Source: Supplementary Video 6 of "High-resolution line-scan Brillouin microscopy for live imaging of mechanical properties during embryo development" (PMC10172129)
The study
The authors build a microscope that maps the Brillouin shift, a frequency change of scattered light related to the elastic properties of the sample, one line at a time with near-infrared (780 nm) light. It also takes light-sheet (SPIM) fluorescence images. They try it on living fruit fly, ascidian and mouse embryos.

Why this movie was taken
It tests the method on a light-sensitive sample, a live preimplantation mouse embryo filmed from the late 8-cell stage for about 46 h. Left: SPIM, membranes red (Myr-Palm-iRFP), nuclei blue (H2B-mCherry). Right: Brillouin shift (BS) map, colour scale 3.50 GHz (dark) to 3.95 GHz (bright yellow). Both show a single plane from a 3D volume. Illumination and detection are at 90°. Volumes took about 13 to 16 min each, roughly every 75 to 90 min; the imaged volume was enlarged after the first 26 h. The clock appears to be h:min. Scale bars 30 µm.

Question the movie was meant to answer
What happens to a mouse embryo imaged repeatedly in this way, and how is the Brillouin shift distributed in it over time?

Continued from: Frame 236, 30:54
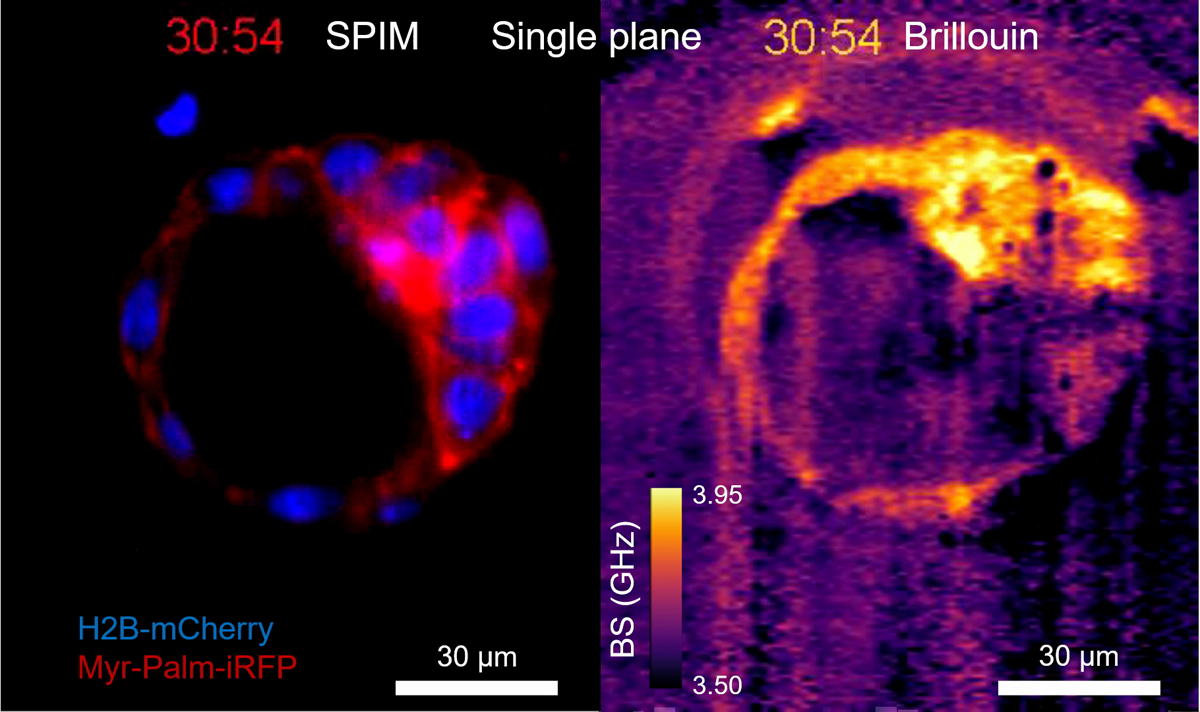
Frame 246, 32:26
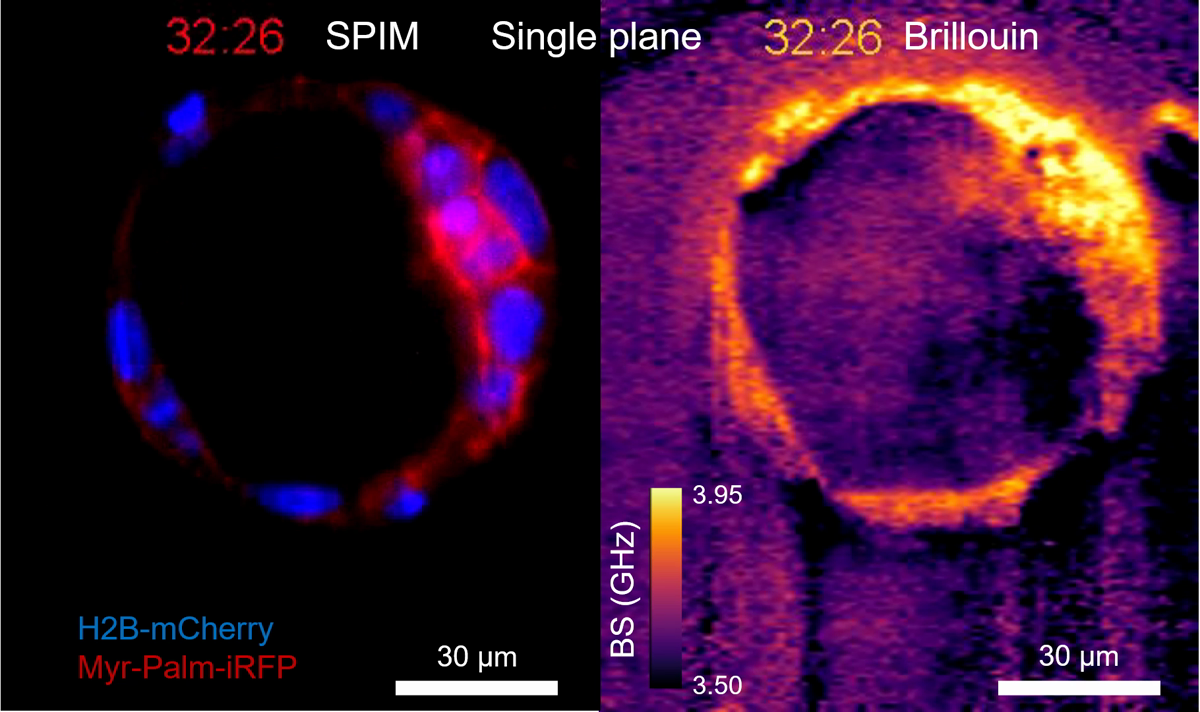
The trophectoderm reseals and refills the blastocoel within about 90 minutes, so the deflation was reversible. The cavity grows from roughly 50 × 60 to 60 × 73 µm, and the embryo rounds up to about 82 µm, still short of its 29:22 size. Ion-driven water entry probably restores pressure. The near-side wall moves back to its old boundary and thins, and several mural nuclei flatten again. The compact chromatin has barely moved while the wall returned to meet it, which supports an excluded body.

The inner cell mass region spreads from a wedge into a crescent against the outer layer, probably under fluid pressure, though rotation may contribute.

The cluster's near part keeps a very high shift, but the bright cavity-facing tip is gone, so it was no lasting stiff spot. The deep crescent now reads intermediate, perhaps because light crosses less tissue. A haze and a dark patch spill across the cavity edge without matching membranes, so neither maps cell mechanics.

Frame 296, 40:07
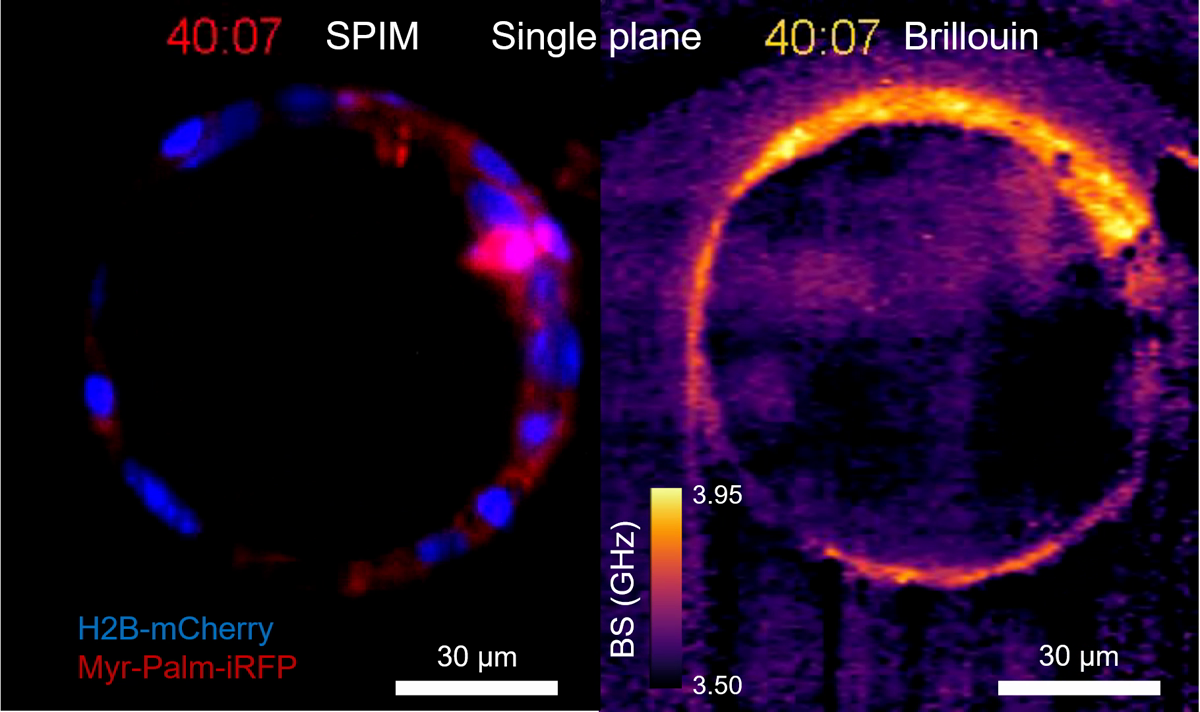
The blastocyst runs through another deflation-and-refill cycle and ends well expanded. It swells to about 90 µm by 33:58, deflates to roughly 80 × 76 µm by 35:31 while keeping its cavity, and stays near that size until 38:35. It then re-expands to about 93 µm by 40:07, so the trophectoderm still seals and pumps after 40 h. Slow resealing or a balance between leak and pumping could explain the pause.

During deflation the cells gather into a thick cluster and the compact chromatin again separates from the wall. Small, dense, round chromatin bodies about 4-6 µm wide lie among the clustered nuclei at 35:31-38:35. On re-expansion the wall meets the excluded chromatin and mural nuclei flatten. The cluster now thins to a layer with one small, membrane-bright clump facing the cavity, and a maximum projection shows further small dense bodies and membrane-bright cells scattered beyond this plane. Some inner cells are therefore probably dying or dispersing, although other inner cells may lie out of plane and no death marker confirms it.

The near wall and cluster remain high-shift, but less so than at 32:26. The surroundings also drop, so this does not show softening. The dark deep region overlaps nuclei and remains unreliable.

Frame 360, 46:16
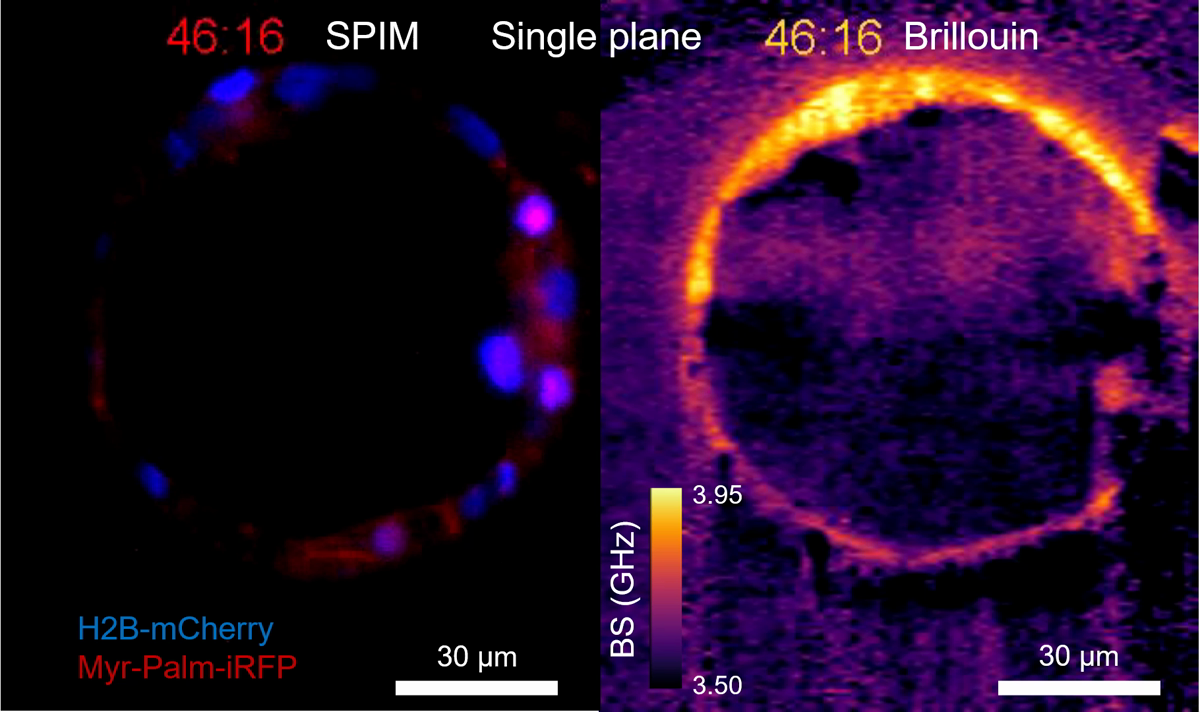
The blastocyst swells to its largest size, contracts, and ends expanded again. It reaches about 100 µm at 41:40, above any earlier size. By 43:12 it has contracted to about 83 × 88 µm with a crumpled, angular outline. At 44:44 the near wall is still buckled, and by 46:16 it is smooth again at about 90 µm. Probably a leak released tension and ion-driven water entry restored it, so sealing and pumping persist at 46 h. No hatching is visible.

A dense, ragged chromatin mass in the mural wall at 41:40 may be a dividing trophectoderm cell. At 43:12 one mural cell rounds up, with a round nucleus and a distinct high-shift bulge. Recoil or early mitosis could explain this; a thicker cell also mixes in less fluid signal, so stiffening is not shown.

By 41:40 the membrane-bright clump has shrunk to a small bright cell flush with the wall. Compact nuclei line this side at 43:12-46:16, and one nucleus projects into the cavity from 44:44. No thick inner cell mass remains in this plane, and a maximum projection shows membrane-bright cells and small chromatin fragments dispersed across the cavity. This makes rotation alone an unlikely explanation and suggests inner-cell death or scattering, without a lineage or death marker. Survival and cavitation are supported, but normal lineage development is not.

The shift drops by about 0.08 GHz across the cavity midline and follows no cell boundary.

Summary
A preimplantation mouse embryo builds a sealed, pumping epithelium around its inner cells. Normally, E-cadherin adhesion and actomyosin tension compact it, then trophectoderm ion transport draws in water to form the blastocoel. Here the embryo, described as late 8-cell, already held at least twelve nuclei in a maximum projection at 00:00. Its outline smoothed by 02:34, bulged briefly at 03:51, and its cells divided asynchronously, with about ten nuclei in this plane by 11:35 and little growth. A cavity was clear at 14:09 and enlarged at 15:27. By 16:44 it had collapsed, shrinking a little further by 18:01, then refilled to a thin-walled blastocyst by 21:53. A small contraction began by 23:10 and peaked around 24:27, with larger partial deflations at 30:54, 35:31 and 43:12, each followed by re-expansion. Probably leaks or contractions released pressure, and resealing plus pumping restored it; neither was seen directly. The embryo was largest at 41:40, about 100 µm, and ended expanded at 46:16, about 90 µm. The inner cell mass region thinned after 35:31, with dense chromatin bodies that suggest cell death.

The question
The movie answers partly. The embryo survived 46 h of repeated imaging and kept dividing (06:26-12:52, 23:10), cavitating (14:09) and re-expanding (20:36-21:53, 46:16). One embryo without an unimaged control cannot show that imaging was harmless; hatching or normal lineages were not seen, and possible inner-cell death late on leaves normality open. Brillouin shift was high and fairly uniform in blastomeres at 00:00, about 0.2 GHz above the surroundings. After cavitation it was high in the cell cluster and trophectoderm, and close to the outside fluid in the watery blastocoel (14:09, 21:53, 30:54). That spatial contrast is clear. Changes over time are not, because global offsets of about 0.06 GHz, depth loss, thin walls and dark bands crossing tissue (30:54, 46:16) obscure them.

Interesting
1. After one near-complete collapse, later deflations were partial, keeping a cavity. Junctions may seal sooner as trophectoderm matures, or 75-90 min sampling missed the deepest points. The cycles are well supported; the trend is tentative. Faster, low-dose imaging with a junction reporter and lumen tracer, beside unimaged siblings, could test this and light stress.

2. The thick inner cluster at 30:54 became a thin layer by 40:07, with none evident at 46:16. A projection, which does not depend on the chosen plane, also shows dispersed membrane-bright cells and small chromatin fragments by 40:07-46:16. Inner-cell death or scattering is therefore moderately supported, spreading under pressure may contribute, and the cause is unknown. Whole-volume tracking, NANOG/GATA6/CDX2 staining and cleaved caspase-3, with unimaged siblings, could distinguish these.

3. A compact chromatin body stayed outside the retracted embryo at 30:54 and matched a high-shift spot. It first looked condensed at 14:09, while a projection shows another compact round body from 00:00, so an excluded dying cell is likelier than a polar body. A second high-shift spot beside the embryo had no clear nucleus and lies near faint labelled debris. Location is fairly certain, identity is not. Lineage tracking, death dyes and refractive-index imaging could separate identity, density and elasticity.

